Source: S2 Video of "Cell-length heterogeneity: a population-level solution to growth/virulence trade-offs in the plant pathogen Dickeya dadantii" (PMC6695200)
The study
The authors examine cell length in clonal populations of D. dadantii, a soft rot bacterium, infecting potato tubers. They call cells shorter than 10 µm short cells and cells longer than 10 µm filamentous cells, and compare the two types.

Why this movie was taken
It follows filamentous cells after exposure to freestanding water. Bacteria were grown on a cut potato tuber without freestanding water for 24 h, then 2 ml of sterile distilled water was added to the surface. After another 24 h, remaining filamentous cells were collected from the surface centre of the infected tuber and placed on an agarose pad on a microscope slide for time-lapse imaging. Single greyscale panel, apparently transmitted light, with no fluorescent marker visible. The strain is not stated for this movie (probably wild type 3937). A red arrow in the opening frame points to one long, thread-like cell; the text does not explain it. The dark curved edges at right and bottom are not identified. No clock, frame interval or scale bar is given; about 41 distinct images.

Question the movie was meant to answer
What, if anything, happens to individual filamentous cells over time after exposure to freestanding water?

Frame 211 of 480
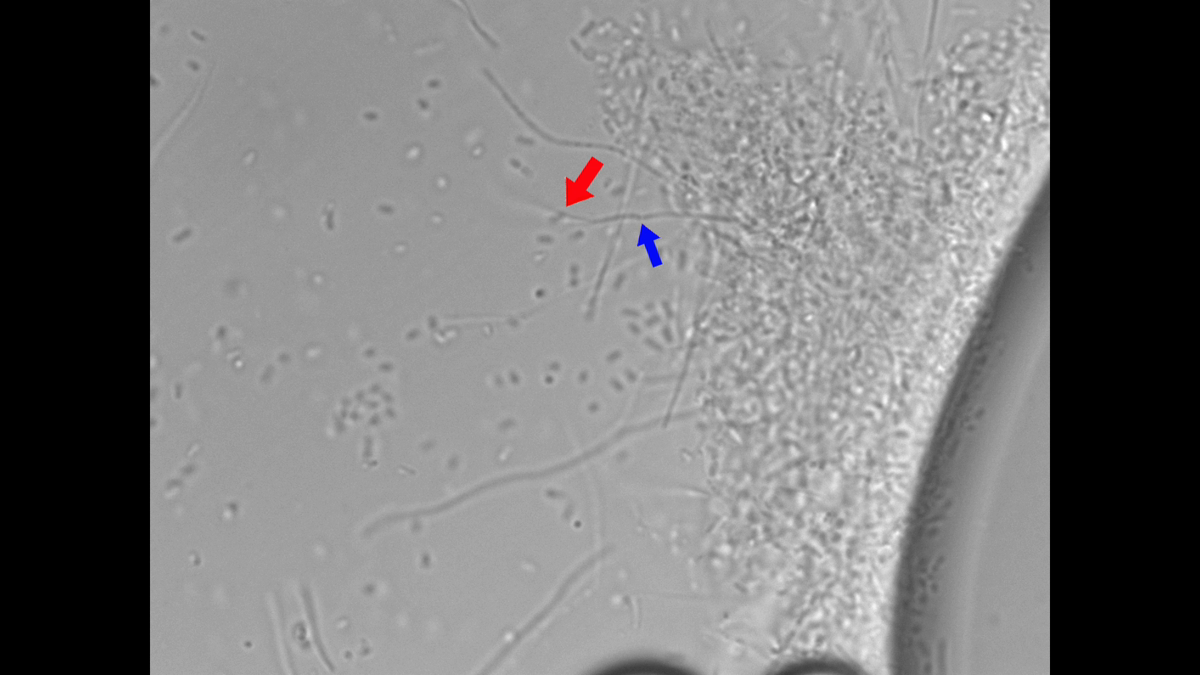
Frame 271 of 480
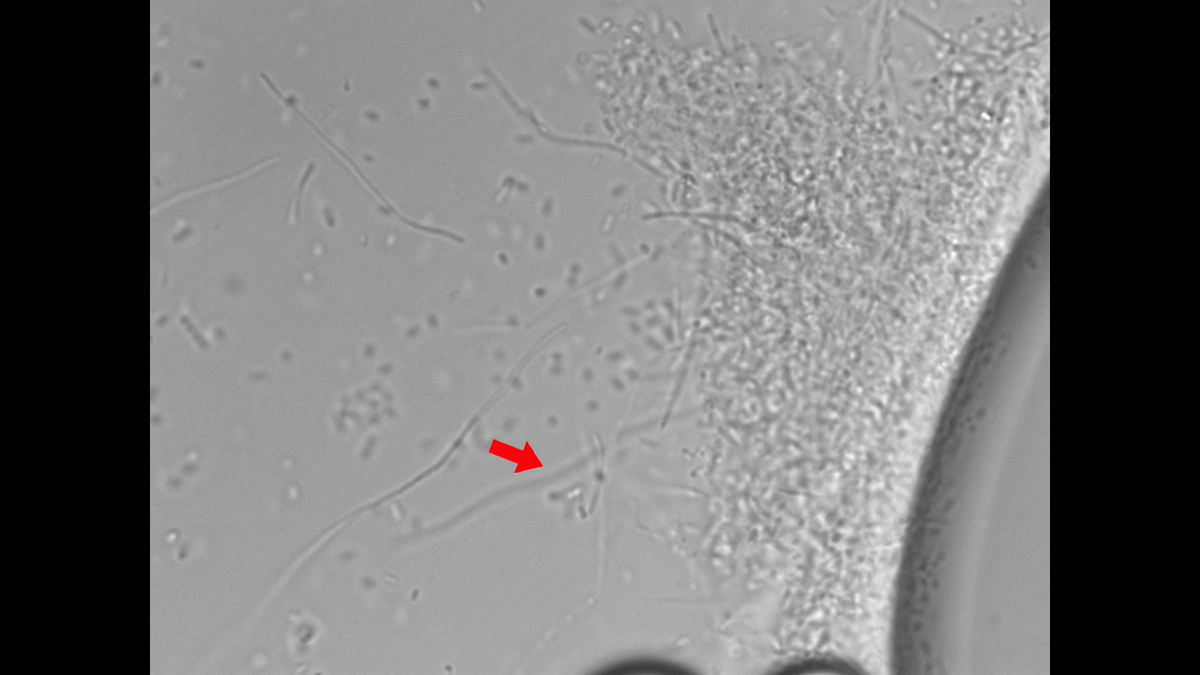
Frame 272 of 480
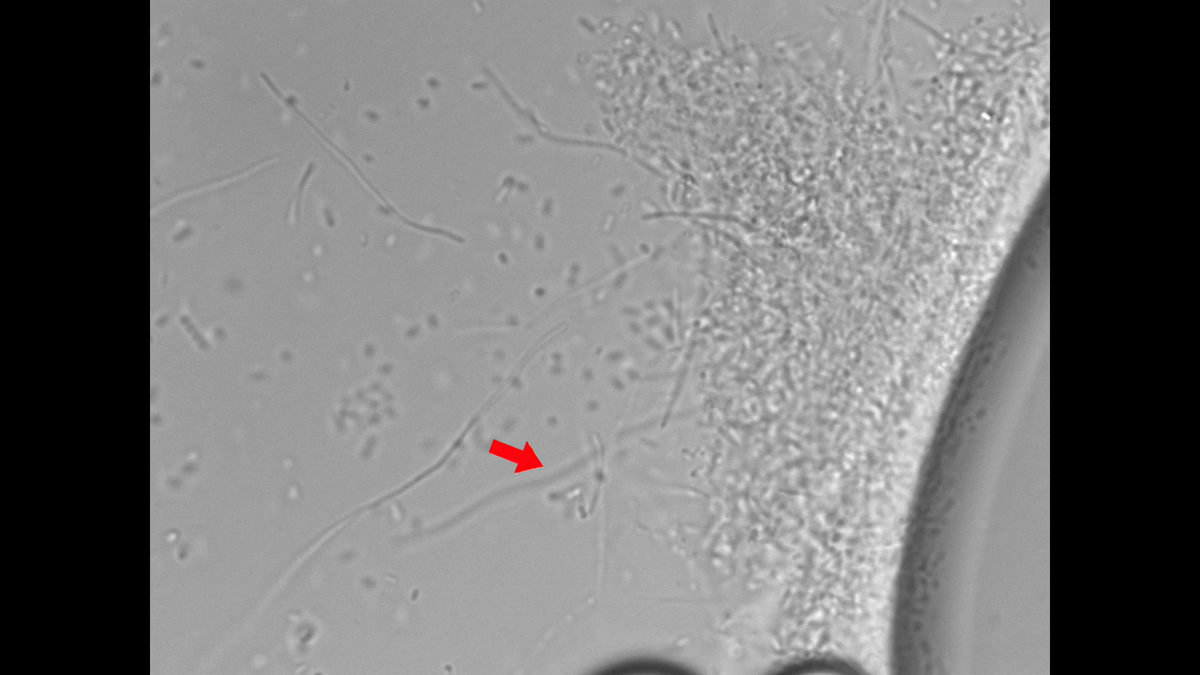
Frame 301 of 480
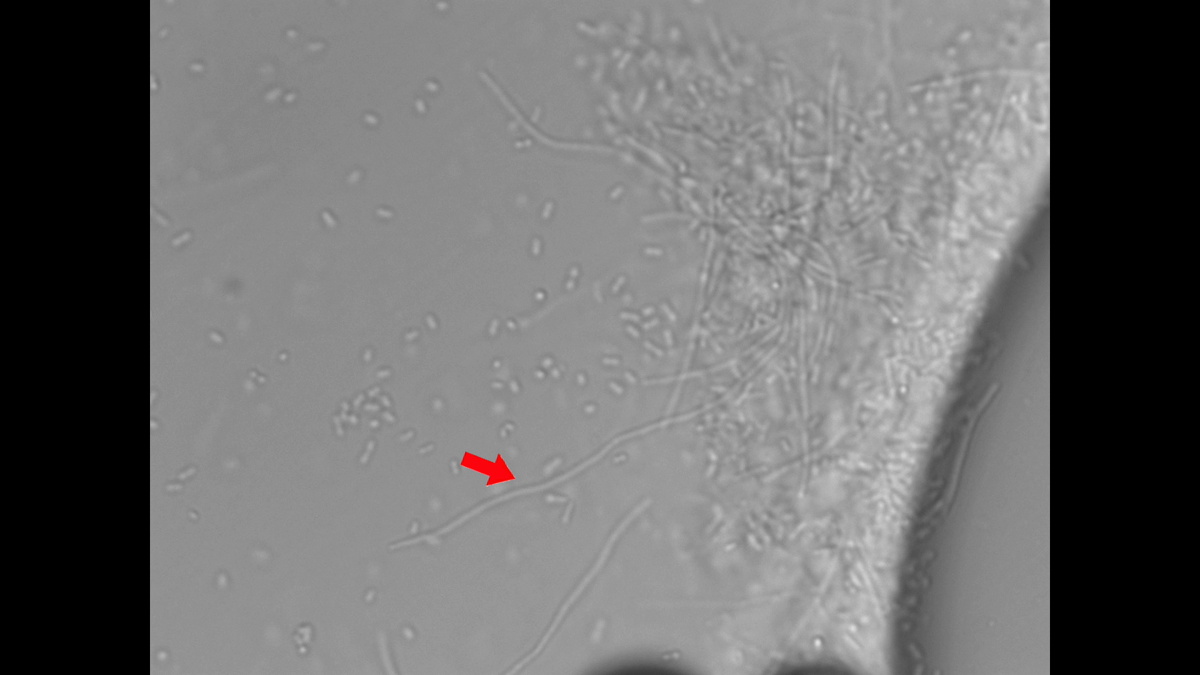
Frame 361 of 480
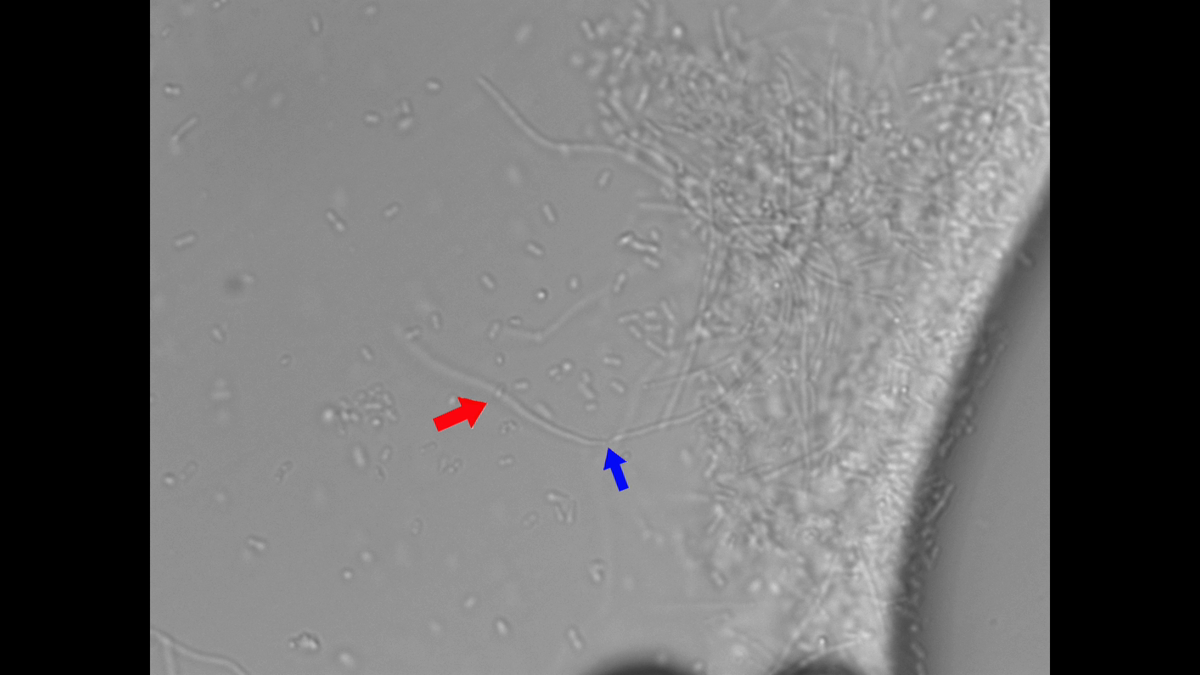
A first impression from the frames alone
Division releases a long free filament and leaves an anchored one, rather than producing short cells. Seen: in both events the outer part that disappears spans many rod lengths, the rooted part remains intact, and no series of further cuts into short rods is seen. Established: E. coli filaments allowed to divide again can use many potential sites and give normal-length cells (cited in the summary). Inference: these filaments may activate few sites at a time, so early division mainly detaches long propagules from the mass, a possible dispersal step. Later cuts could fall outside the movie.

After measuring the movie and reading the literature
Anchored bacterial filaments lose long outer pieces
In 2 of 4 soft-rot bacterial filaments rooted in a clump, an outer piece about 13 to 20 ordinary cells long disappeared at one point and the rooted part stayed, but the movie is 16 still images and neither lost piece (0 of 2) could be followed, so it cannot show whether they stayed long or soon became short cells.

Dickeya dadantii makes long filaments in rotting potato, and its authors argue that free water turns them back into short virulent cells. S2 Video is their picture of that change. The first reader saw long outer pieces released and rooted parts left, rather than short cells.

What could not be tested comes first. The file is 16 stills held 30 frames each, with no time step. Neither lost piece (0 of 2) could be followed, so "released whole", "rather than short cells" and "dispersal" are untested. There is no septum marker and no dry control movie.

What is seen is narrower. Of four rooted filaments followed, two lost a long outer piece, one bent at a joint but kept its outer part, and one was intact in all 16 images. The two lost pieces measured 181-188 px and about 250 px when last in good focus, against 12-15 px for short rods: about 13 and 18-20 rods long. The second stub measured 93, 90 and 95 px before and after; the first kept about 50 visible px for eight images. Before the loss, each outer part swung about the later cut point.

Several measurements go against a clean reading. Contrast at the joints was no stronger than ordinary dips, even on the uncut filament. The bend at the second site was there from early images. Rod-like objects sat at the second joint around the loss and at the first stub tip later, and could be adherent cells or small products. Rod counts did not rise, but drift makes them weak. Free filaments did not match the lost pieces: 260 against 188 px, and 168 against about 250 px.

The best reading, for these two filaments only, is ordinary stepwise shortening: one septum parts first and the outer cell is carried away. Breakage at a bend, or parting of cells already divided, remains possible.

The paper says the movie shows filaments forming "multiple shorter cells". Its Fig 12 draws middle-length filaments before short cells; Figs 1, 3, 10 and 11 do not show the time-lapse. The nearest opened paper, on uropathogenic E. coli, shows successive, mostly off-centre cuts and some abnormally long early products. What is left as new is two examples in Dickeya, from filaments rooted in a clump. The useful lesson is about evidence: S2 shows single separations yielding long pieces, not the production of short cells. Following detached pieces with a clock and scale bar would settle it.

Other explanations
1) Mechanical breakage at a bend under liquid movement, without completed division: about 17%. For: swinging and drift, early bend at event 2's site. Against: joint pre-exists at the cut, stubs persist without visible lysis.
2) Parting of members already divided before imaging, or of overlapping or adhering filaments: about 13%. For: event 1's joint is seen four images ahead; contrast cannot tell septum from overlap. Against: each traces as one smooth thread earlier.
3) The outer piece broke into many short cells in the unsampled gap, as the authors' wording suggests: about 7%. For: unknown interval; rod-like objects at event 2's joint in 375 and 405; the later 168 px filament is shorter than the lost piece. Against: no row of rods on the old track; rod count 75 after against 70 before event 2, though rods drift.
4) The outer piece only left focus: about 3%. Against: the stub ends sharply at the joint in 8 and 3 later images.

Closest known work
Nearest: PMC9233674 (opened), uropathogenic E. coli filaments reverting on agarose: successive divisions, about 75% of first divisions away from midcell, pinched-off cells averaging 4.66 um with about 10% at least twice the mean, first and second divisions sometimes giving abnormally long cells that later correct; dispersal proposed. Same: few cuts at a time, some long first products, dispersal idea. Differs: usually rod-sized pinch-offs, full lineages followed, free filaments. What is left as new: two examples in Dickeya of a 13-20-rod outer piece lost from a filament rooted in a clump.
PMC6695200 (source, opened): claims multiple shorter cells; see above.
PMC4402645 (opened), Xylella: elongated cells bridge clusters, weakly anchored biofilm may detach under shear; no filament division in the passages read.
PMC9714745, PMC4981707, PMC6133276, PMC7394356: search results only, not opened. The E. coli "size laws and division ring dynamics" work was searched for and not returned.

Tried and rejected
Matching lost pieces to later free filaments by length: failed for both. Septum detection by contrast along the filament: joints did not exceed dips on uncut stretches, so neither a septum nor the absence of more septa can be claimed. Rod counts as a readout of short-cell production: too noisy. Uncut top filament checked for loss of a rod-sized tip: the 177 to 162 px difference in a check comes with different hand-set ends, and the panels show the tip within about 10 px in all blocks from 31 on, so no loss. S1 as a control for cutting: no followed reversion.

